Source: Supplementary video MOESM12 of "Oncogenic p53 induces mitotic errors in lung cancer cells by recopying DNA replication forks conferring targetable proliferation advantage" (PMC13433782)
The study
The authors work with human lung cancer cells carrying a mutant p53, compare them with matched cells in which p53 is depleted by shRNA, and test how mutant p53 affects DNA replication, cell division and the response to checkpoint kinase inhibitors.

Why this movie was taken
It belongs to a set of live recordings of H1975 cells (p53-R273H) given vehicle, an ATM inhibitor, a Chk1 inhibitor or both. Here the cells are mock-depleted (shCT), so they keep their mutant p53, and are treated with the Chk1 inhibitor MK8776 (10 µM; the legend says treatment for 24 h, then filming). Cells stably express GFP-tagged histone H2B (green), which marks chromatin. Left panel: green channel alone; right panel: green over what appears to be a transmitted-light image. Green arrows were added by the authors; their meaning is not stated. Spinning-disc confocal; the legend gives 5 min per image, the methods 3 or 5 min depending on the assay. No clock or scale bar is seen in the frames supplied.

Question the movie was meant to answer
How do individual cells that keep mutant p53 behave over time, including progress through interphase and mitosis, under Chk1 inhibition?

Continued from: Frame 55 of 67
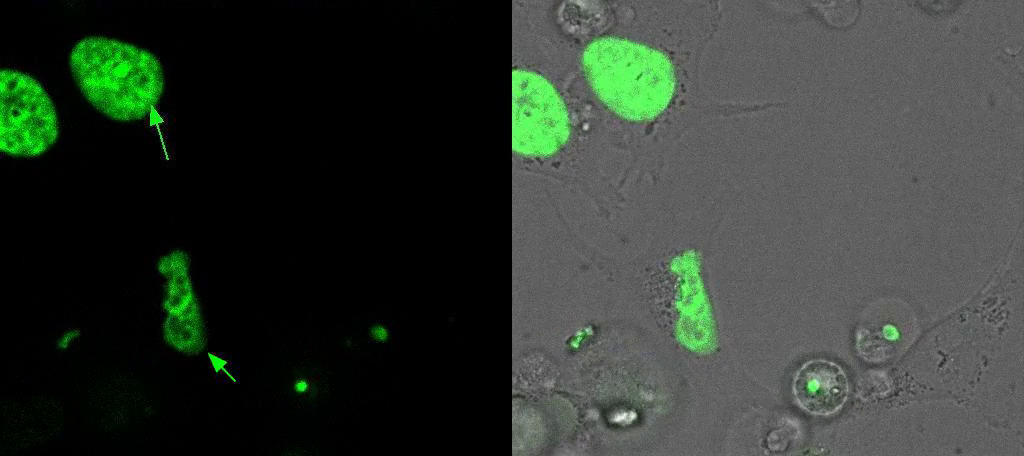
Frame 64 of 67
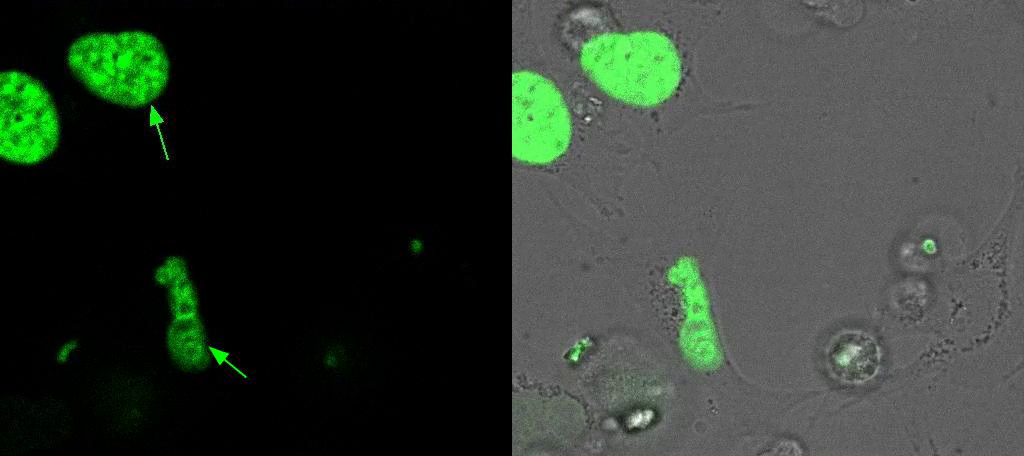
The lobed cell keeps its nucleus in a column for nine more intervals (about 45 min at the legend's rate) without segregating chromatin. The middle narrows, and an H2B-rich band straightens across the junction between the stacked small lobes and the largest lobe. A cleavage furrow would be expected to sever or part them by now, so a fold or two pressed envelopes with peripheral chromatin is likelier. The stretched shape persists, suggesting sustained squeezing or pulling.

The arrowed large nucleus broadens and gains a shallow dent on the side near a rounded corpse; pressure from it or cytoskeletal force could do this. Its H2B-rich focus shows a clear dark halo, then blends into patchier chromatin. This fits perinucleolar heterochromatin seen in shifting planes, since no threads or rounding follow. Both large nuclei remain in interphase under Chk1 inhibition.

The granular spread cell withdraws along its margin, and the vesiculated corpse moves the same way, probably adhering to it. Chromatin in this corpse and in the once-blebbed one fades and returns, again suggesting rolling.

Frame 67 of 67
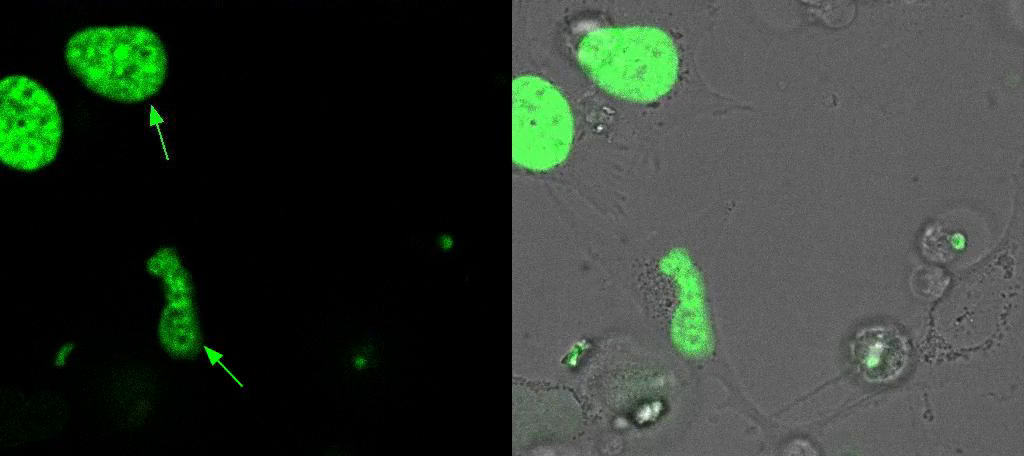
The followed cells end the movie as they began, in interphase. The lobed nucleus holds its column and hooked tip as it shifts slightly toward the two large nuclei, but the sharp H2B-rich band across its waist bends and blurs into the surrounding chromatin. The lobes neither part nor condense, so a fold or pressed envelopes tilting through the optical plane still fits better than a furrow or segregating chromosomes. The arrowed large nucleus loses its shallow dent and becomes smoothly egg-shaped, as expected of elastic, transient deformation.

A round, compact H2B-positive body appears in open space for a single frame, probably a floating apoptotic fragment. The granular spread cell keeps drawing in its margin, and both neighbouring corpses move with it.

Over roughly 5.5 hours at the legend's rate, Chk1 inhibition produced no visible mitosis in these few cells. They could be stalled with replication damage, but the recording is shorter than a typical cancer-cell cycle, so arrest is not proven, and the origin of the multilobed nucleus remains unseen.

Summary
Chk1 normally restrains CDK activity when replication is stressed, limiting origin firing and delaying mitosis. These mutant-p53 cells, which probably lack a proper p21-dependent G1 arrest, were filmed after about 24 h in MK8776. Times assume 5 min per frame (about 5.5 h in all; 3.3 h at 3 min).

Two large nuclei stayed in interphase throughout, with decondensed chromatin and nucleolus-like holes. A third cell, already lobed at the start, kept reshaping: its lobes gathered into a rosette by about 70 min (frame 15), showed rimmed compartments by 240 min (frame 49) and stretched into a column by 270 min (frame 55), without condensing or segregating chromatin.

Corpses with compact chromatin were present from frame 1; in one, the chromatin ball left the focal plane for most of frames 10–51 and then returned. One rounded cell ballooned by about 170 min (frame 35), probably in secondary necrosis. Two other interphase nuclei were lost from view together at about 145 min (frame 30), probably by detachment.

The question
The movie answers it partly. Under Chk1 inhibition, the few living labelled cells that keep mutant p53 remained in interphase, moved and changed nuclear shape; none visibly entered mitosis (compare frames 1, 10, 30, 40 and 67). The lobed nucleus never divided, even when drawn into a column (frames 55–67). The companion vehicle film of the same mutant-p53 cells, of almost equal length, shows at least five mitoses, and the p53-depleted film under the same inhibitor shows one cell pass from prophase to two daughters. The absence of mitosis here is therefore suggestive, but each film is one field with few cells. In other cancer lines sensitive to MK-8776, the drug causes DNA breaks in S phase through CDK2 without driving cells into mitosis (PMC4811467), so cells stalled in a damaged S phase would fit. Dead cells with pyknotic or fragmented chromatin were already there (frame 1), so drug-induced death is possible, but no labelled cell was followed from healthy interphase into death. The film is shorter than a typical cell cycle and starts after a day in drug. It cannot establish arrest, its cause or any role for mutant p53.

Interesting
1. The lobed nucleus changed from necked lobes to rosette to column within hours (frames 1, 15, 40, 67). Its envelope may be unusually soft, from altered lamins or an earlier failed division. The reshaping is clear, the cause is a guess. Lamin A/B1 staining, a membrane marker and filming from drug addition would separate one lobed nucleus from several.

2. The arrowed large nucleus gained about a quarter in cross-section, mostly by frame 28, while the lobed nucleus in the same frames did not grow. It may be enlarging in S or G2 without dividing, or simply flattening. From about frame 43 an H2B-rich focus also appeared at its central hole and later showed a dark halo; this could be perinucleolar heterochromatin, but a focal shift or fold could look the same. Z-stacks with a DNA-content stain, EdU, fibrillarin and γH2AX would test both.

3. A dead-cell remnant moved against a smooth nucleus, which then caved in where it was touched and became kidney-shaped (frames 23–29). Tumour cells may be engulfing dying neighbours, with the cargo deforming the nucleus. Contact before denting is clear, engulfment uncertain. Membrane and LAMP1 markers, pH-sensitive dye on corpses and blocking phosphatidylserine recognition would test it.

